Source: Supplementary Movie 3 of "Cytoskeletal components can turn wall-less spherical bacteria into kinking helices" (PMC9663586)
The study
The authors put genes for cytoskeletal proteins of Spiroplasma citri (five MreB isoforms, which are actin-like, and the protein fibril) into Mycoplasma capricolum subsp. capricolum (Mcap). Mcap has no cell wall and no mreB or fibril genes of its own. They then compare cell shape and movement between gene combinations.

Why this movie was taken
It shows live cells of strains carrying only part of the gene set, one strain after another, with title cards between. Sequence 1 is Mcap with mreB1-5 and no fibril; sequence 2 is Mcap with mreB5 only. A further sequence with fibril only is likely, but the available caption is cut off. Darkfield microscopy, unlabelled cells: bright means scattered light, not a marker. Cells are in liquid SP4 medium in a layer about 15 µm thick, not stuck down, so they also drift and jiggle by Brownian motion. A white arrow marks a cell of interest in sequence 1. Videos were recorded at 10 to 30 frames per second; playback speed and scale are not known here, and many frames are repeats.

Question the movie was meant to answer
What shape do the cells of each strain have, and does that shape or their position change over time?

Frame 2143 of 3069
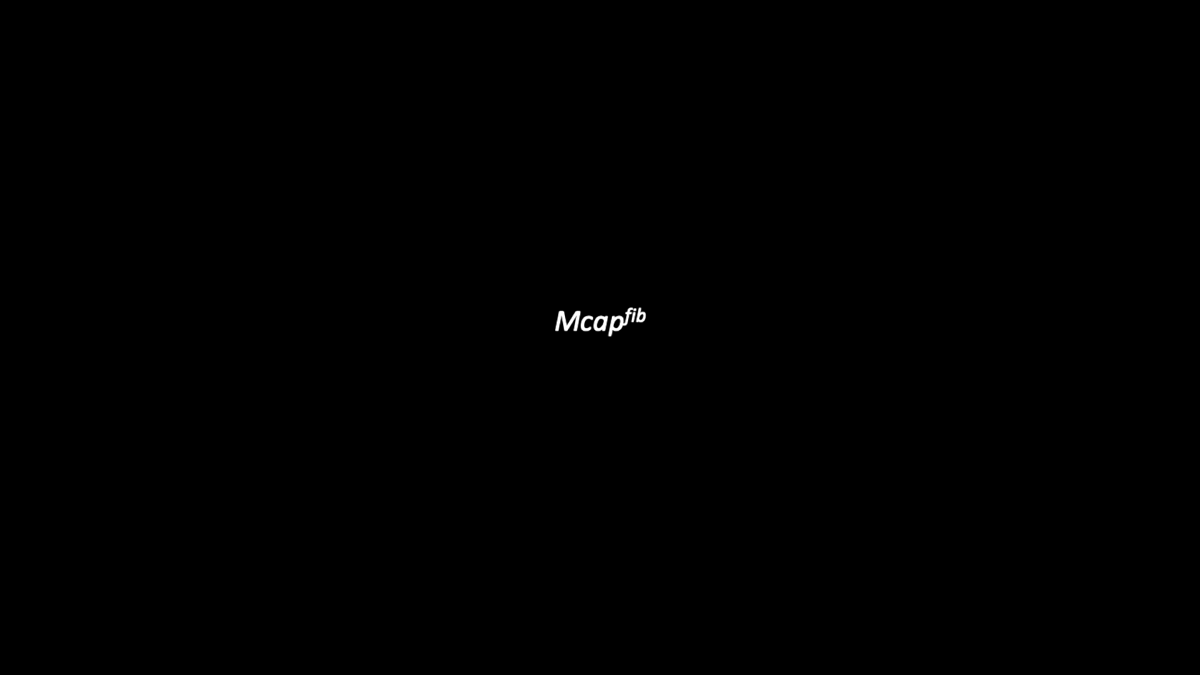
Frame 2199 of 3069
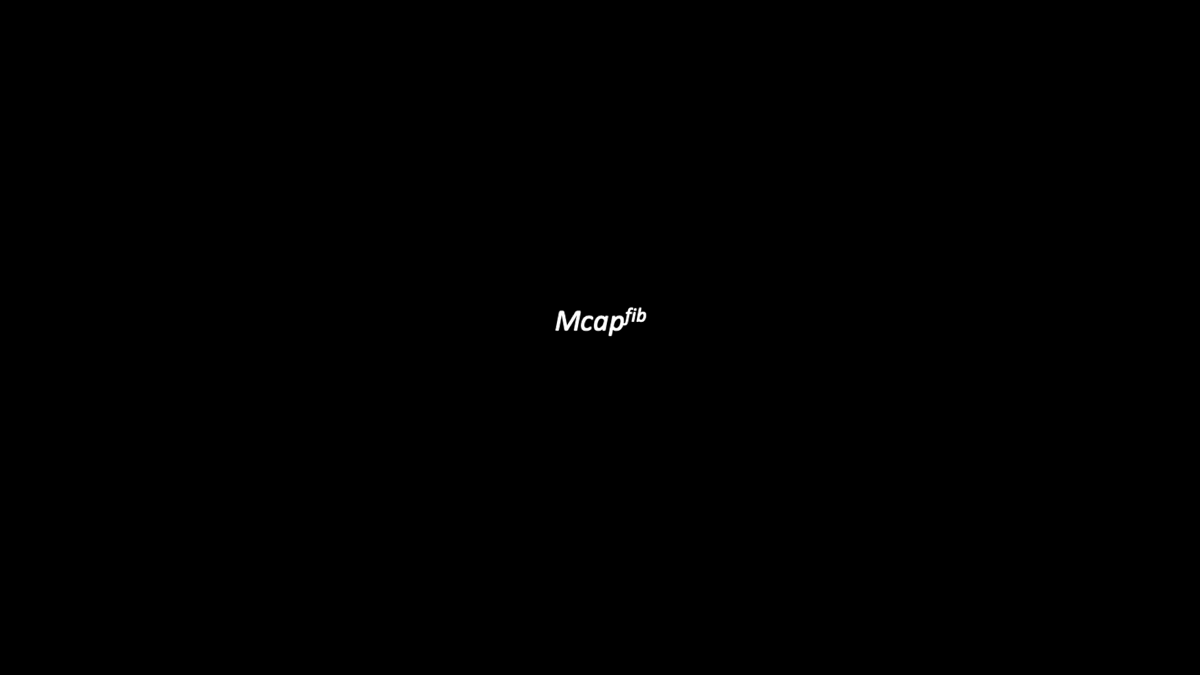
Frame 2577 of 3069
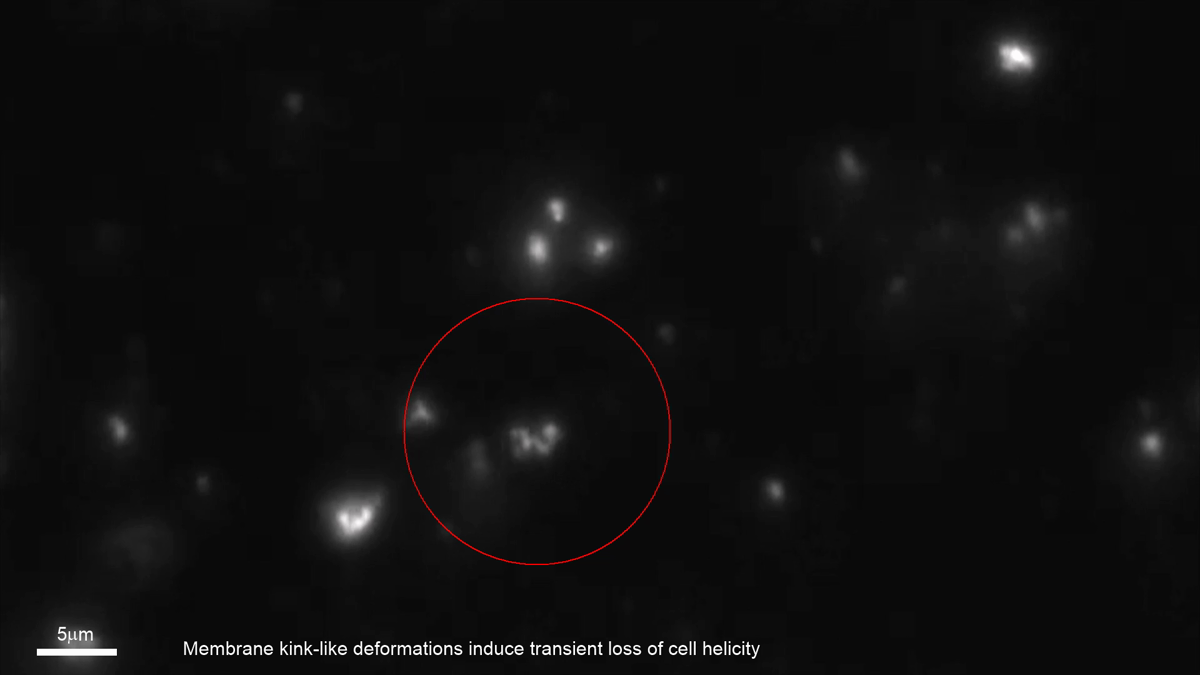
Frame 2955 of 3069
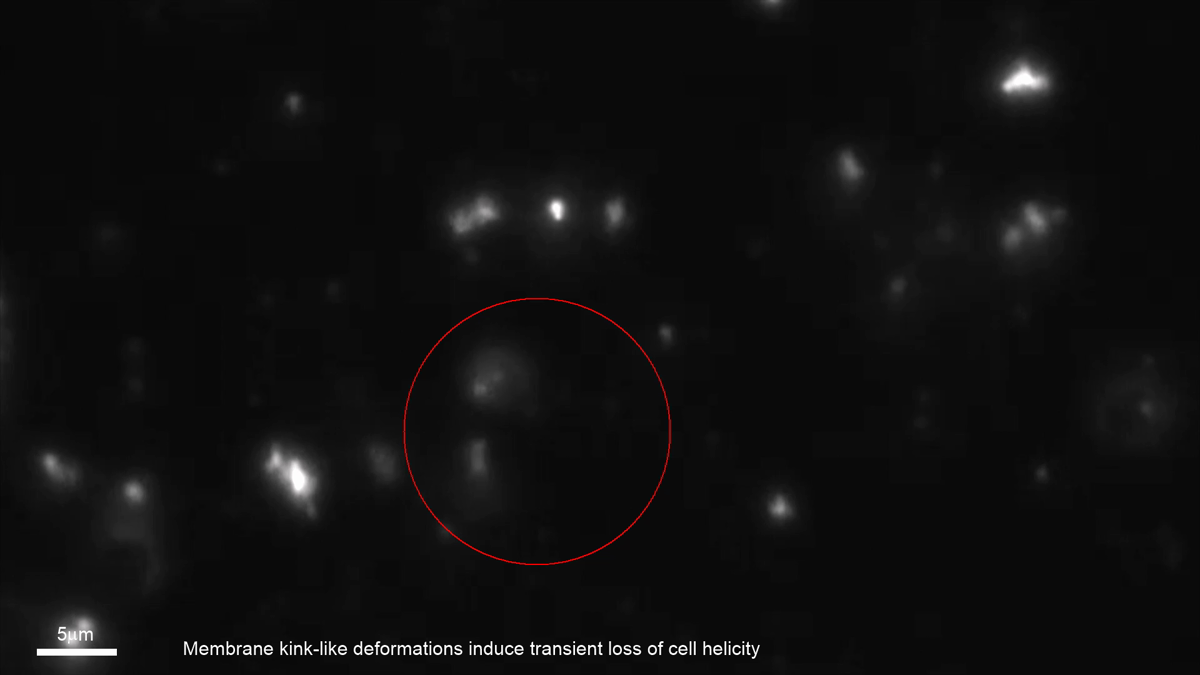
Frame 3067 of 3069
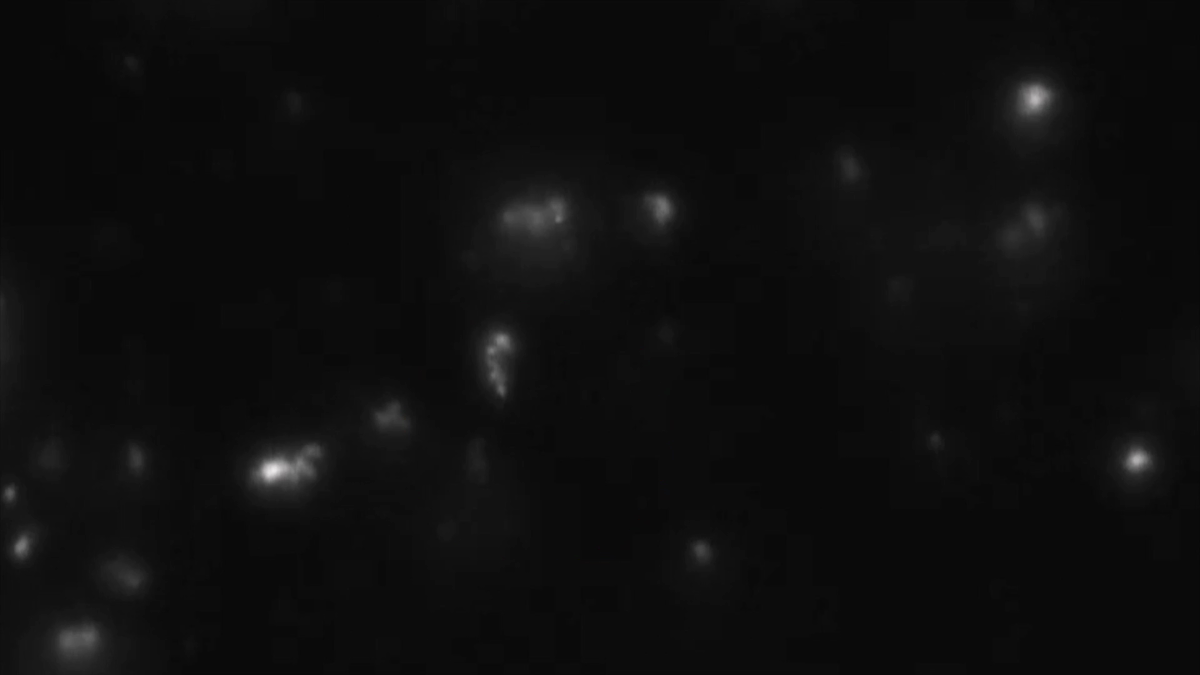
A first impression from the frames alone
Kink-like folding and recovery occur without any MreB. Seen: the fibril-only cell goes from a beaded line about 4 µm long to a loop-like form (2294), a compact body (2380, 2552), a W (2577), a beaded line again (2638, 2895) and, late in the sequence, a fold whose arms are still beaded. Established: fibril is not an actin-like ATPase, and this host has no mreB of its own. Inference: folds that look like kinks can come from thermal bending of a soft helical ribbon, or from some host process. 'Kink-like deformation' alone is therefore not evidence of MreB work. It is also surprising that the presumed stiff backbone allows near-complete folding of so short a cell.

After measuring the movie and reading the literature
Fibril-only mycoplasma cell bends sharply without MreB
One small helical mycoplasma cell carrying only the Spiroplasma fibril gene bends sharply and straightens again many times in about 26 seconds with no MreB present, which the source paper itself reports and draws; whether heat or an active process drives the bending is untested.

What drives the bending is untested here. ATP depletion, a viscosity change and more cells are needed, and none is available: this is one cell in one movie.

The circled fibril-only cell really does bend and recover. Over 144 frames it switches between a beaded line of 3.3-4 µm and L, V, W and arch shapes. Of 76 frames with a near full-length outline, 28 are straight within 30°, and a strict count leaves 23 with a clear bend. A corner fits better than an arc in 16 of 32 bent frames, and the other 16 are undecided.

One part of the observation is misread. The 'compact bodies' are probably the cell seen end-on: their peak is 1.4 times brighter but total light is about the same, and frames 2599-2623 show the cell shrink to a spot and lengthen again. Those frames do not show near-complete folding.

The finding is in the source paper. It states that fibril alone gives short helices kinking capacity with transient loss of helicity, and Figure 4 shows, by my match, this very cell. The authors call it intriguing because fibril lacks ATPase activity, and propose that fibril helps generate force. Figure 3 and Supplementary Figure 2 add only still images.

What remains is the caution that such bends need not be driven. A reviewer made a similar point, and the control added was another genotype. That cell shows no strict bend in 26 usable frames, but it also carries MreB and may be stiffer. Empty-vector fields show only short cells, so there is no host-only control.

I put simulated passive chains through the same fit. A persistence length of 1-2 µm gives strict bends in 28-35% of frames, against 30% seen. That agrees with the first reader's passive reading. Against it, the chains give many moderate bends and few above 90°, the reverse of the cell (11% and 41%; a check shows this is stable to selection). But the real fits include false end hooks that the smooth simulation lacks. The required softness is also below my textbook expectation for a membrane tube. These results pull both ways, and bend angle has no clear memory at 0.18 s, too coarse to follow a kink.

Of the papers opened, the nearest outside the source describes fibril-only helices without kinks; a later review calls such cells static helices, which fits poorly with this movie.

Verdict: bends real in this cell, compact forms mostly projection, result already published, cause undecided.

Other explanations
1. Active, fibril-dependent kinking (authors' view). For: excess of sharp angles over a passive chain. Against: paper says Fib lacks ATPase activity; kink travel not resolved; no ATP test. 
2. Host-driven process. For: metabolism presumably intact (inference). Against: helicity and kinking are lost together by passage 8. No usable host control: untransformed and empty-vector fields show only short cells. Rivals 1 and 2 together 35%.
3. Projection of a rigid tumbling helix. Explains compact forms, not L, V, W shapes at near full length. Under 5%.
4. Hinge at an incomplete division site. For: one sharp corner in many frames. Against: corner position varies and W shapes occur. Within the 15%.
5. Smooth thermal bending (first reader). Matches the strict bend fraction at persistence length 1-2 µm, fails on angle spread. Not excluded; included in the 50%.

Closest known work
PMC9663586 (source, opened): same observation and, by my match, same cell; reads it as kinking; no thermal analysis in the parts read. Left as new: only the passive-chain comparison and the end-on reading of the compact frames, for one cell.
PMC9710875 (opened): fibril-only syn3B cells form helices, pitch 0.72 µm. Same: fibril alone gives helicity. Differs: no bending or kinking described in the passage read.
PMC13310574 (review, opened): says fibril makes Mycoplasma-derived cells 'a static helix', which sits uneasily with this movie.
PMC6244147 (opened): S. citri Brownian motion, cells modelled as rigid ellipsoids; no shape fluctuations in the passages read.
PMC13310577, PMC9582952, PMC8432965 seen in search only.

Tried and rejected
Tracking script out of memory, redone. Masked two-arm fit gave false hairpins on foreshortened cells: its 106/144 (fibril), 170/181 (MreB5), 24/154 and 12/151 (Movie 2) are not used as bend counts; Movie 2 was refitted. My earlier claim that smooth thermal bending is disfavoured rested on a geometric simulation and a textbook stiffness; the same-pipeline simulation reproduces the strict fraction, so I weakened it. First same-pipeline runs failed: no output and zero frames kept because fitted length is shorter than true length. Synthetic angles were recovered within about 2° except one straight case read as 25°. The MreB1-5 cell was judged by eye only (neighbours overlap).

